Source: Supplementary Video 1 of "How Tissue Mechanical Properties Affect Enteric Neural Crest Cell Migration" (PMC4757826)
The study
The authors measure the stiffness and collagen structure of embryonic chick and mouse gut, and use explants on 2D substrates and in 3D collagen gels to study how enteric neural crest cells (ENCCs, the precursors of the gut's nervous system) behave in surroundings of different stiffness.

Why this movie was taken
It is the time-lapse of the 3D gel assay. An embryonic day 6 chick gut (duodenum to distal colon dissected, mesentery removed) is embedded in a 660 Pa type I collagen gel with DMEM and 10 ng/mL GDNF, a protein normally secreted by gut mesenchyme that binds a receptor on ENCCs. It is filmed by transmitted light on an inverted microscope at about 37 °C; no fluorescent marker is used. Single panel. Filming began about 1 h after embedding. The methods give 1 image/min, but whether every image is kept in this file is not stated. The matching figure labels ileum, caecum and umbilicus, but the movie frames carry no labels, clock or scale bar.

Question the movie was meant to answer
What happens at the gut wall and in the surrounding gel over time, and where and when does any change occur?

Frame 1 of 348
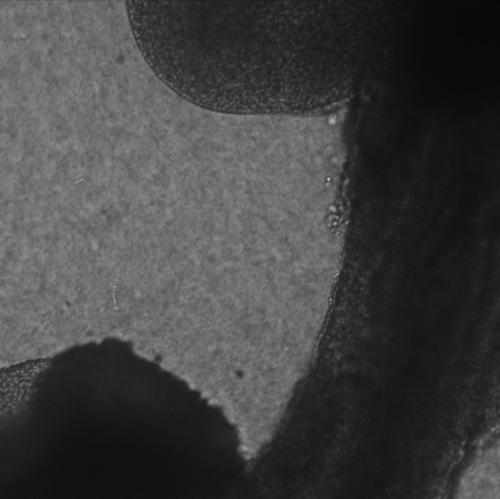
This is an embryonic day 6 chick gut, a tube of inner epithelium wrapped in loose mesenchyme and a thin outer covering, enclosed by a soft collagen network. From other work, ENCCs enter from the vagal neural tube and advance toward the anus through the mesenchyme, with their front around the caeca or proximal hindgut at about this age. Mesenchymal GDNF acts through RET and its co-receptor GFRα1 to support their survival, proliferation and migration. Here GDNF is also supplied in the gel, so the assay asks whether cells will cross the gut wall and invade a 660 Pa matrix, and from which part of the gut.

The broad, dense band is probably ileum, the smooth-edged rounded lobe beside it a caecal bud, and the opaque, ragged mass the umbilical region, its roughness perhaps left by dissection; these identities are inferred from anatomy. About 1 h after embedding, the tissue borders are sharp and the gel between them shows fine texture but no recognisable invading cells or aligned fibre tracts. A few rounded, refractile bodies sit against the presumed ileal wall, possibly cells or debris loosened by removing the mesentery. Without a marker, any cells that emerge cannot be identified as ENCCs by appearance alone.

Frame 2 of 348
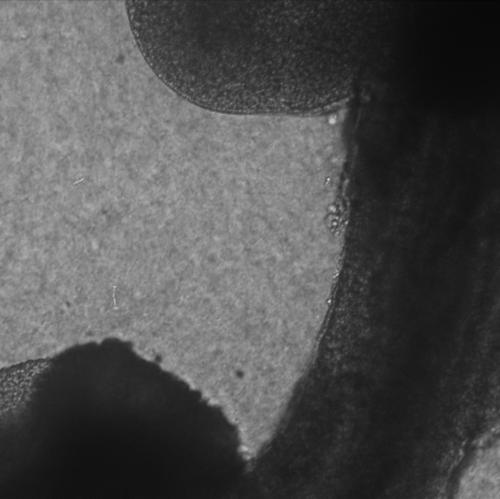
The gut and its collagen surroundings are essentially unchanged over this single step. No cell has crossed the wall of the presumed ileum, caecal bud or umbilical mass, and the gel fibres keep the same texture without being drawn toward the tissue. The whole gel looks brighter, but evenly and with its pattern in place, so this is a change in illumination rather than matrix remodelling.

The rounded bodies along the ileal wall remain attached, with displacements too slight to separate crawling from small movements of the wall or focus. This quiet start is expected if the interval is about a minute: mesenchymal cells, including ENCCs, typically migrate at tens of micrometres per hour, and they would probably first have to pass the outer covering and grip the collagen. The frame therefore serves as a second baseline and says nothing yet about whether GDNF or the soft gel permits invasion.

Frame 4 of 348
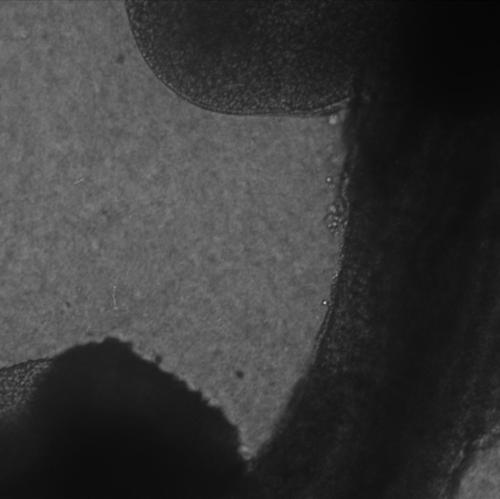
The gut wall and surrounding collagen are still at baseline: no cell has entered the gel, and the fibres show no pulling or alignment toward the presumed ileum, caecal bud or umbilical mass. The gel's dimming is uniform, so it is not matrix remodelling.

The only local activity is among the rounded bodies on the ileal surface. One small body midway along the wall shifts slightly outward over the two steps and now stands clearer of the tissue edge, while its neighbours in the clump nearer the caecal bud change outline slightly without leaving. Neither shows the elongated shape or protrusions expected of a cell gripping collagen. Surface cells blebbing or rounding up, or loose debris settling, could explain this as well as the start of emergence; only continued outward travel would favour migration.

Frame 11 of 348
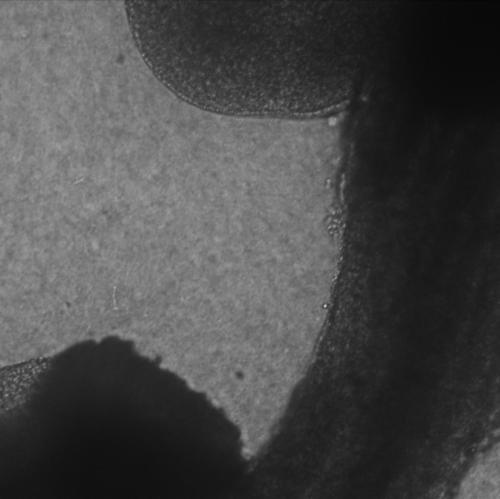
The gut is shifting slightly within its gel, but no cell has left it. The caecal bud's free edge advances a little into the space beside the ileum, and the bodies on the ileal wall slide a short way along it, away from the bud, while marks in the open gel stay put. Because bud and bodies move the same way, the tissue is probably settling, relaxing or swelling after embedding. Softer wall detail suggests some tilt or focus change too. Early smooth-muscle tone could contribute, but no contraction and recovery is visible.

This weakens the earlier hint of emergence: the small body midway along the wall has not continued outward, and it remains round, without protrusions. The clump nearer the bud also stays attached, so carriage by the wall explains both better than crawling. The collagen shows no alignment or inward pull, so there is still no sign of cells exerting traction on it.

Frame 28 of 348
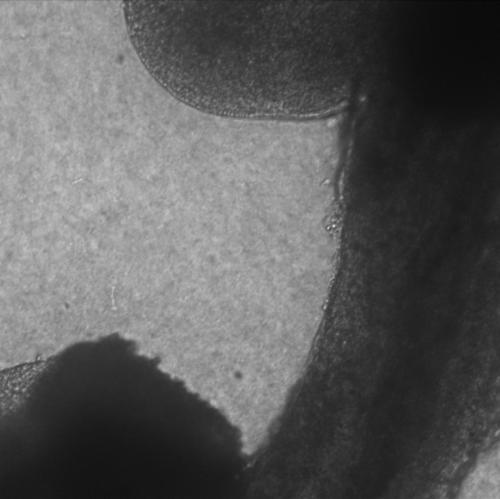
The gut is still slowly settling, and no cell can be seen crossing into the collagen. After roughly 17 min, if every image was kept, the caecal bud bulges marginally farther into the gap and the lower ileal wall leans slightly toward the umbilical mass. Marks in the gel near that mass shift a little the same way, while those beside the bud barely move. The soft gel is probably being pushed along by the tissue; traction from the umbilical side or slight drift could also contribute, but there are no aligned fibres to suggest cell pulling.

The lone body midway along the ileum now blends into the wall instead of moving outward, which further weakens the idea that it was emerging. The clump nearer the bud changes outline but stays attached. A small bump stands clearer on the tissue edge flanking the umbilical mass; it could be a bleb, a loosened surface cell or debris brought into focus. The overall brightening is illumination, not matrix remodelling.

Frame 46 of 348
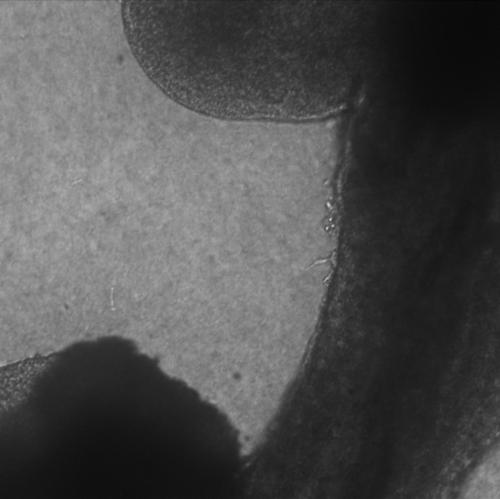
The ileal wall now shows its first convincing invasive activity: a cell at its surface, between the clump and the lower wall, is extending a process into the collagen. A small swelling appears there about midway through the interval, then sends out a thin process that lengthens and forks over roughly the last six frames. A shorter spike follows just below it, and part of the clump nearer the bud becomes elongated. Debris carried by the wall would not grow and branch this way.

The process is probably an actin-driven protrusion gripping collagen fibres, with the cell body still at the wall, so this is probing rather than completed exit. ENCCs responding to GDNF are plausible, but mesenchymal or outer-covering cells could look the same. The caecal bud and umbilical mass send out nothing comparable, and the collagen shows no clear alignment. The lower ileal wall continues its slow bulge, which alone would not make local spikes.

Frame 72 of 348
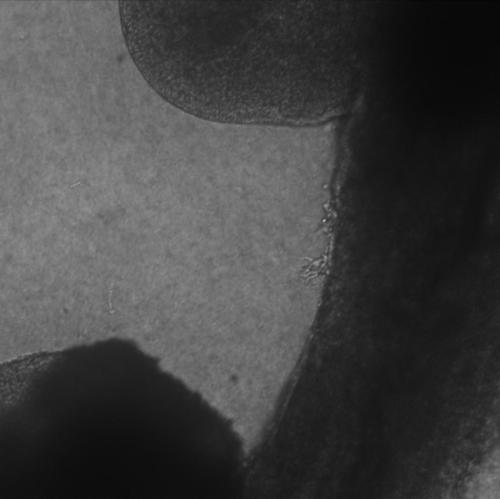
The single foothold on the ileal wall has become a small invasive tuft: where one forked process stood, several short, branching processes now fan into the collagen. The change is gradual: the process persists at first, then thickens and is joined by neighbours over the second half of the interval. The tuft's outer limit barely advances as the wall bulges toward it, so the gain is in breadth and branching rather than distance. One cell ramifying, or several emerging at a shared weak point in the outer covering, would look alike here. ENCCs often migrate as contacting chains, so followers using the first exit are plausible, but unproven without a marker.

The clump nearer the caecal bud is less beaded and more irregular, perhaps because its cells are starting to spread, yet it remains at the wall. The bud and umbilical mass still release no visible cells. Gel marks near the lower ileum shift slightly away from it, which fits pushing by the bulging tissue better than inward traction by the tuft.

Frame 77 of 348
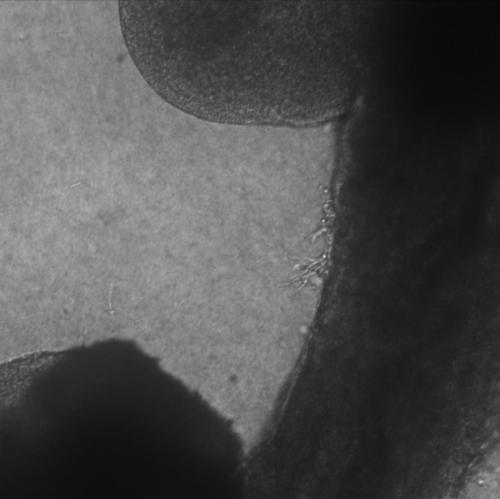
The cells at the ileal foothold are now pushing deeper into the collagen rather than mainly adding branches. Their processes straighten and lengthen outward, slowly at first and then faster from about midway, while the wall beside them barely moves, so this is active extension and not carriage by the bulge. A rounded swelling at the tuft's base could be a cell body following its processes out, but no cell has detached. Judged against a caecal bud probably a few hundred micrometres wide, the tips gain tens of micrometres, which is fast for whole cells over five frames, so thin protrusions probably lead.

Invasion is also spreading beyond this foothold. The clump nearer the bud now sends out its own slender processes, supporting the idea that its cells were alive and spreading. Farther down, a smooth round body appears at the wall and persists, perhaps a bleb or an emerging cell. On the opposite side of the ileum, refractile bodies come to lie in the formerly clear gel beside the wall, so cells are probably leaving there too, unless they arrive from tissue out of view. The umbilical edge shows no more than a first faint stub, and the bud remains quiet. Distant gel marks stay put over these few frames, so any traction is local.

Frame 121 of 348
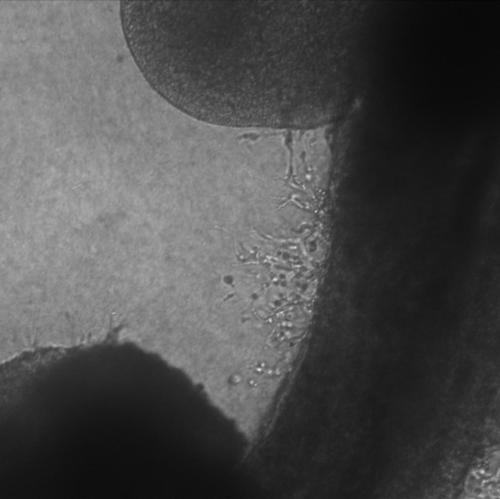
Cells have now moved from probing the collagen to invading it. The two ileal footholds broaden and merge into a front of branched cells along much of the wall, while bodies on its outer side separate from the tissue. The wall advances by less than a cell body, so this is migration, perhaps with followers reusing paths opened by leaders. Lower down, a separate group starts about a quarter of the way through as a smooth process reaching out from the wall, then becomes a string of rounded bodies; the roundest body there matches a mark already present in the gel, so it may not be an emigrant. On the far side of the ileum, the few early bodies become a crowd of elongated cells, so emigration is not confined to one stretch of wall.

The umbilical mass grows short spikes early, which lengthen slowly. The caecal bud follows about a third of the way through, near its junction with the ileum: a short spike appears, then a long process that reaches the ileal cells before the end. ENCCs drawn out by GDNF would fit this, but mesenchymal cells remain possible.

The gel ahead of the ileum, which had been shifting slightly away as the tissue bulged, stops near midway and starts to creep back toward the invading cells, although the wall still advances. That timing fits the first collective pull on the collagen, but slight drift of the explant could contribute.

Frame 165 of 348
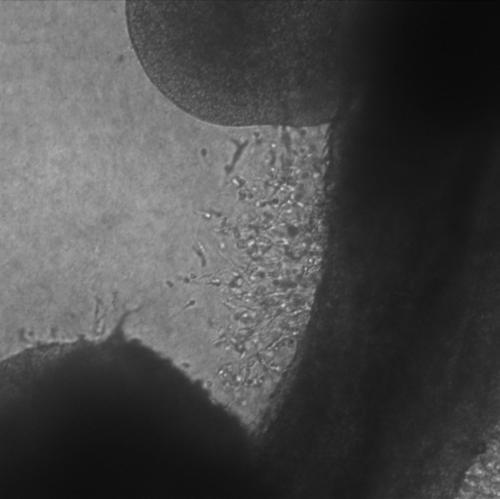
The ileal cells now invade as a continuous, dense network: the separate footholds have joined from the caecal junction almost to the umbilical mass, and the network has deepened steadily outward. Leaders run ahead of it, some as isolated spindles. A round body beyond the earlier front appears to put out a process and move farther away, so it was probably a living cell. Followers fill the space behind with many apparent contacts, resembling the networks ENCCs form in gut; cell division may contribute, but none can be resolved.

The caecal bud now also loses cells: a branched one first creeps along its edge, then elongates and detaches. The umbilical mass lags, its main spike thickening into a tapered strand with only sparse bodies nearby. Such regional differences could reflect ENCC supply or covering permeability, since GDNF was added throughout the gel.

The ileal wall barely moves, so the front is not being pushed out passively. Gel marks far ahead creep toward the front by nearly half a cell body, and the bud's free edge draws back in the same direction. In collagen gels seeded with beads, mouse ENCCs pull the matrix toward their front (PMC12876838), so cumulative traction is plausible here, though slow drift of the explant would look similar.

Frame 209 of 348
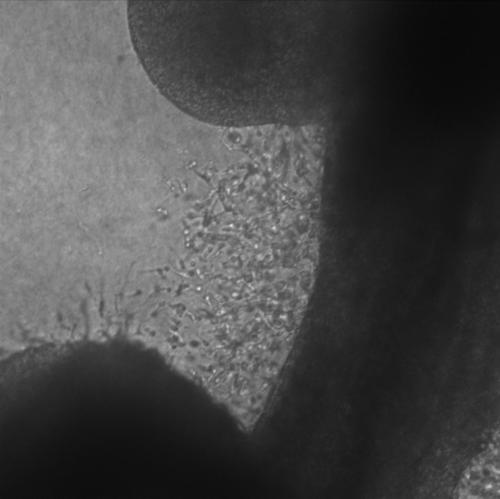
The ileal cells keep advancing as a connected front, now reaching the umbilical mass and filling the corner between the two tissues. The edge moves outward steadily by several cell lengths, far more than the slight bulge of the wall, so migration drives it, perhaps helped by unresolved division. If images are a minute apart and the caecal bud is 300–400 µm wide, the front gains roughly 70–95 µm per hour. That is brisk but possible for ENCCs: in mouse gut, individual cells average about 60 µm per hour and some hold about 130 for hours (PMC4101823).

Leadership is temporary: the spindle ahead of mid-ileum wanders and is overtaken around a third of the way through, as new branched cells take the edge. ENCCs in mouse gut leapfrog in the same way, with none keeping the lead for more than two hours (PMC4101823), and crowding and contact probably bias cells toward empty gel.

The umbilical mass sends out more, longer processes, some angled toward the ileal cells. Attraction, collagen tension between the tissues, or chance could explain that angle. Emigration there remains sparse, while the caecal bud's free edge stays bare away from its junction, so invasion remains regional despite shared GDNF.

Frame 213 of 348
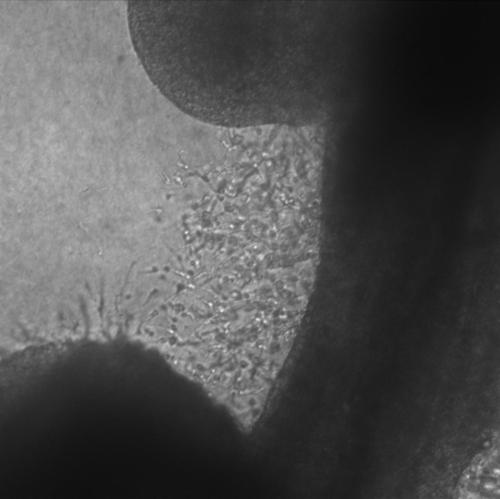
The ileal cells are probing and rearranging within their front rather than extending it: its outer limit barely moves over these four steps, while individual cells keep changing shape. The foremost mid-ileal cell stretches a fine process into empty collagen, then shortens it again, though its body creeps only slightly outward. Such cycles of actin-driven extension and withdrawal probably let a leader test collagen grip before committing its body. A second cell becomes visible just behind it, first elongated and then more compact; it may have crawled or risen into focus.

Nearer the umbilical mass, two touching bodies on one slender strand separate as the outer one shifts forward. This fits a leader and follower in a chain, but sister cells or two nuclei moving along the same process would look similar. A rounded cell beside the caecal junction loses its compact outline, perhaps by spreading. Marks in the open gel and the long umbilical processes hold position, so no large-scale matrix pull accompanies this activity.

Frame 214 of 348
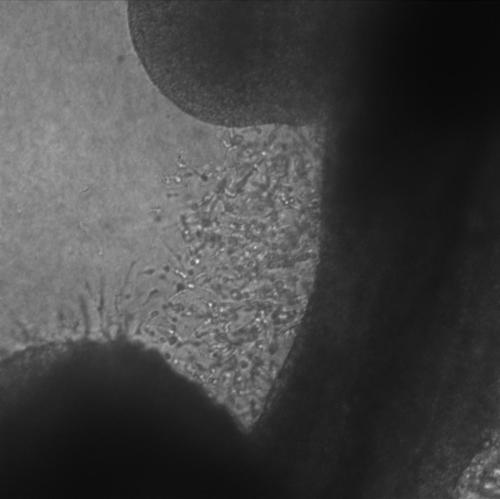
The ileal cells continue to explore and reshape within a front whose outer limit holds still, and one near the umbilical mass takes a clear step forward. The outer of the two bodies on the slender strand slides along its leading process and becomes a tapered spindle, while the body behind stays put and the gap between them widens. This suggests that a protrusion grips the collagen first and actomyosin contraction then brings up the cell body. The separation makes two individual cells more likely than two nuclei in one process, though they could still be sisters.

At mid-ileum, the foremost cell stays in place, while the compact one behind it elongates again, so its shape is cycling rather than progressing. Closer to the caecal junction, an elongated cell gathers into a rounder body with a thin process. The umbilical processes and open-gel marks do not shift, so these movements are local. The overall dimming is illumination.

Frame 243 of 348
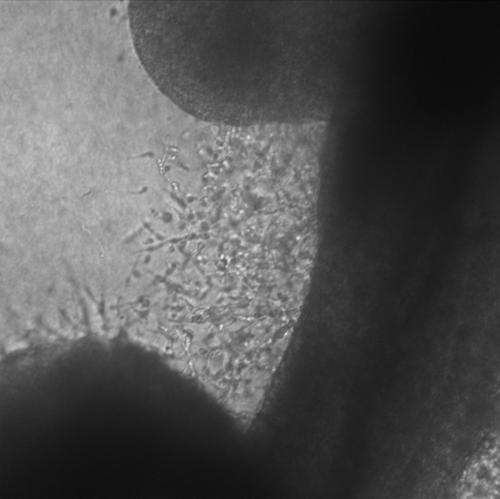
The ileal cells resume their advance, this time by sending leaders into open collagen rather than moving as an even edge. Near mid-ileum, outward-pointing processes lengthen from about midway, and a long strand with bodies along it trails back into the network. This looks like chain migration, though overlapping cells could mimic it.

Closer to the caecal bud, a spindle stands clear of the front late in the interval, then rounds its body and extends a very long, fine process outward, almost to a linear gel mark. The mark makes no jump when the process arrives, so the process is probably exploring along collagen with little pull of its own. Over the whole interval the mark creeps about a third of a cell body toward the front, as the gel around it does, which hints at a slow collective pull or drift rather than this one cell. The bare gel ahead, with fewer neighbours to inhibit protrusion, probably favours this polarity.

Umbilical processes persist, but some now lean away from the ileal cells, weakening the idea that they are attracted to them. A round body appears beside the bud's free edge; without visible processes or a traceable origin, it is not evidence of emigration there.

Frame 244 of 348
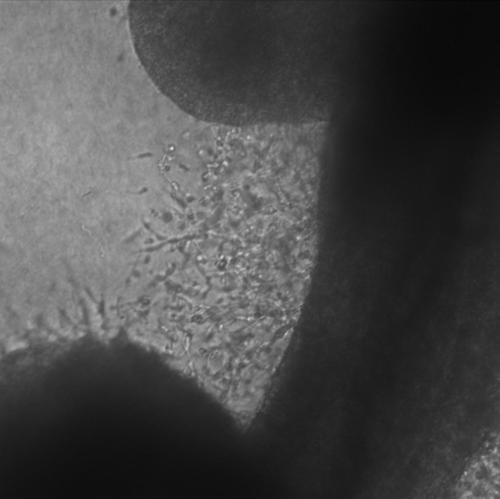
The ileal leaders hold their ground over this step while individual cells reshape, so the front is pausing and probing rather than advancing. The outlying spindle nearest the caecal bud makes the clearest outward adjustment: its body elongates along its leading process while the process tip stays in place. This fits a cell body being drawn along an anchored protrusion, though the rear has moved too little to count as a full step.

Just behind it, the branched cell gathers one elongated end into a compact, refractile bead, probably by withdrawing or rounding that protrusion; a slight focus change could add to the brightness. The other leader's body remains still, and its long process is fainter in the dimmer image, so retraction cannot be inferred. The gel mark ahead of it, the mid-ileal strand and the umbilical processes also stay put, which shows no wider pull on the collagen.

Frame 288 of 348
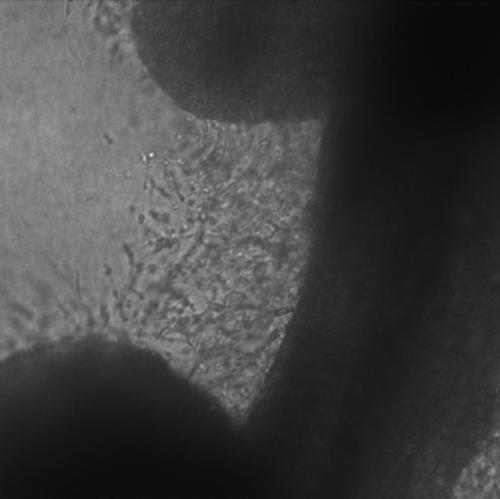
The caecal bud's free edge, bare until now, is becoming a second site of invasion. A few bodies gather there early, at the end away from the ileum, then cells and short processes multiply and extend along the edge toward the ileal junction. They may have crossed the bud's covering here or crawled in from beyond the field. In either case the earlier regional contrast now looks partly like delayed onset, and the round body noted beside this edge may have been an early arrival.

The ileal front mostly reorganises rather than advances. The mid-ileal strand shortens and breaks into separate bodies, while elongated cells realign obliquely, toward and along the umbilical side, so that chain was temporary. The outlying spindle moves outward early, then drifts toward the bud as a lone, compact cell; the second leader is lost from view, by withdrawal or leaving focus. Umbilical processes become denser.

The ileal wall bulges by nearly a cell body, yet the gel mark ahead shifts about half a cell body the opposite way, toward the cells. The collagen between is therefore being shortened, by the push of the wall, by traction from the invading cells, or both; slow drift of the explant could add to the mark's movement.

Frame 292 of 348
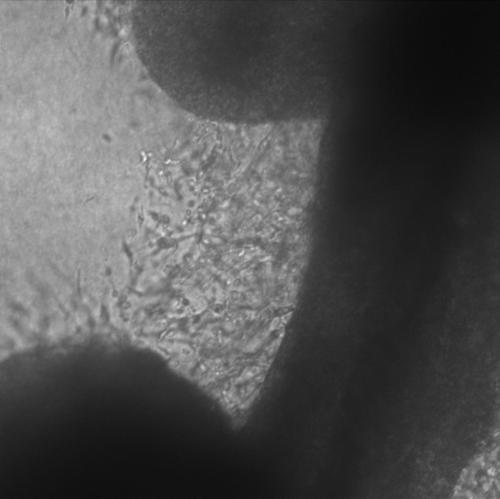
The leading ileal cells are cycling through shapes rather than gaining ground. At the edge of the front near mid-ileum, a compact, angular cell sends a short process toward the caecal side, then draws out into a slender spindle by the end, with its body almost in place. It is probably repolarising, with actin extending a new protrusion along collagen before the body follows, but its direction is along the front rather than into empty gel.

The lone cell beyond the front does the reverse: its two-lobed body gathers into one compact oval with barely any displacement. The lobes merge rather than part, so this looks like contraction between steps, not completed division. Toward the umbilical mass, two bodies joined by a fine thread stay put; they could be chain neighbours or sister cells.

Cells persist at the caecal bud's free edge, but too little changes to show further spread. The gel mark and umbilical processes also hold position, so these shape changes involve no visible wider pull on the matrix.

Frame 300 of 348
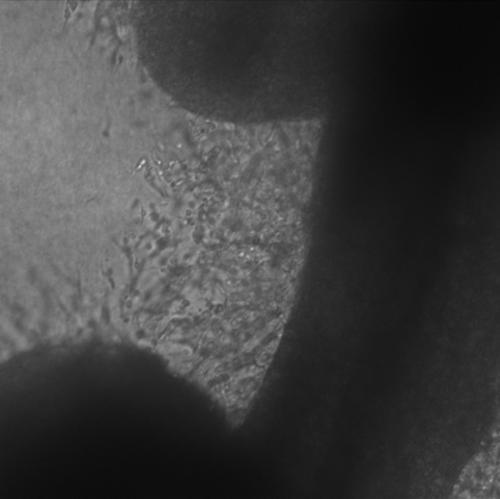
The ileal leaders are still making short cycles of extension and withdrawal, with little net gain for the front. At the caecal side of the edge, the refractile leader sends a fine process outward early, holds it while its body stretches into a curved spindle, then shortens again by the end. Just behind it, a cell draws out over the second half of the interval into a long spindle pointing at that leader. It may be a follower aligning along collagen the leader has already tensioned, or using contact as a guide, but no joining is clear.

Near mid-ileum, the slender spindle loses its outline as smaller bodies appear there; retraction, focus change or division could explain this. The lone cell ahead grows a fine process toward the caecal bud while its body barely moves, so it is alive and polarising again. Along the bud's free edge, cells spread slightly farther toward the ileal junction, supporting delayed invasion there. The gel mark and umbilical processes stay put.

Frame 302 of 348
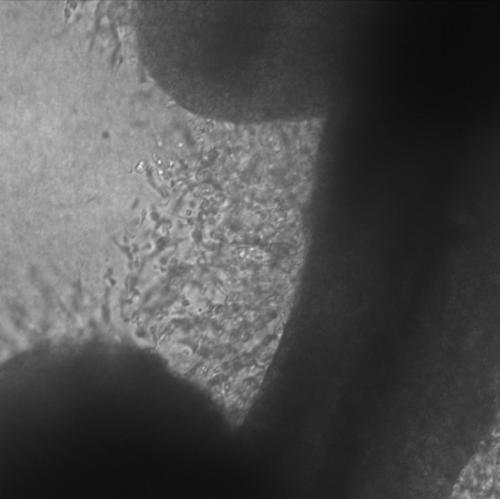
The outermost cells are withdrawing and rounding while the front holds its place. The lone cell ahead of the ileal network loses the process it had extended toward the caecal bud: it shortens first, then disappears, leaving a compact, round body in the same spot. That protrusion was therefore a probe rather than the start of a step, probably because its adhesions to collagen failed to hold or its actin polarity collapsed. A small tilt out of focus could hide a remnant.

Nearer the umbilical mass, a slender front cell also gathers into a shorter, two-lobed body without advancing. The lobes do not separate, so this gives no evidence of division. The refractile leader becomes more compact but keeps a fine outward process, while the spindle behind it stays elongated and still has not clearly joined it.

These cells do not change in unison, and the gel mark stays put, which argues against a shared matrix pull.

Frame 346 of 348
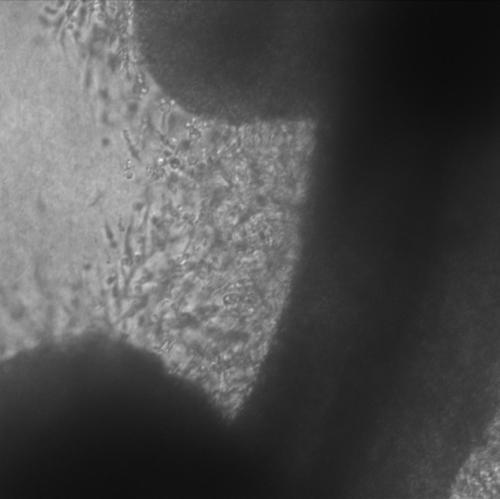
The two invasion fields have now met: cells along the caecal bud's free edge spread gradually toward the ileal junction and deepen into the gel, until scattered spindles bridge the formerly bare gap. This confirms delayed invasion at the bud, though arrivals from beyond the field may contribute.

The ileal front gains little ground, only about two cell bodies, roughly half of which matches the wall's own bulge. Its mid-ileal cells draw out into long, roughly parallel spindles pointing toward the bud. Shared alignment could reflect collagen strained between tissues, contact with neighbours, or both. The spindle behind the refractile leader travels steadily past it toward the bud, so the earlier suggestion that it was following that leader now looks wrong. The leader meanwhile breaks up into small rounded bodies; division, blebbing or cell death are all possible.

The lone cell ahead of the front, which had withdrawn its process, stays round throughout and extends nothing clear again; it may be resting, dying or no longer gripping the gel. It shifts by less than one cell body away from the bud. The linear gel mark nearby moves the same way by about half as much, so part of this is probably carriage by the deforming matrix; wall pushing and cell traction cannot be separated.

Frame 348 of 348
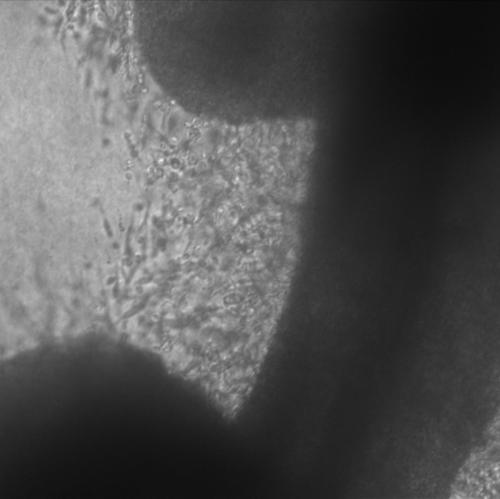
The leading mid-ileal cells are still actively probing the collagen as the recording ends. The foremost spindle, pointing toward the caecal bud, develops a fine process in the first step. By the second, it reaches a faint body farther out in the gel, while the spindle's main body creeps only slightly outward and its gap from the bead behind widens a little. This is probably a protrusion gripping the matrix before the body follows. The faint body loses its curved outline at the same time, so it may be a neighbour making contact or the process's own tip coming into focus. Beside the bud, the remnants of the refractile leader stay clustered, leaving its fate unresolved. The gel mark ahead holds still.

Over the whole movie, cells left the ileal wall first and most densely, with sparser umbilical and later caecal emigration, so the 660 Pa gel permits invasion. Without a marker or a GDNF-free control, neither the cells' ENCC identity nor GDNF's role can be settled here.

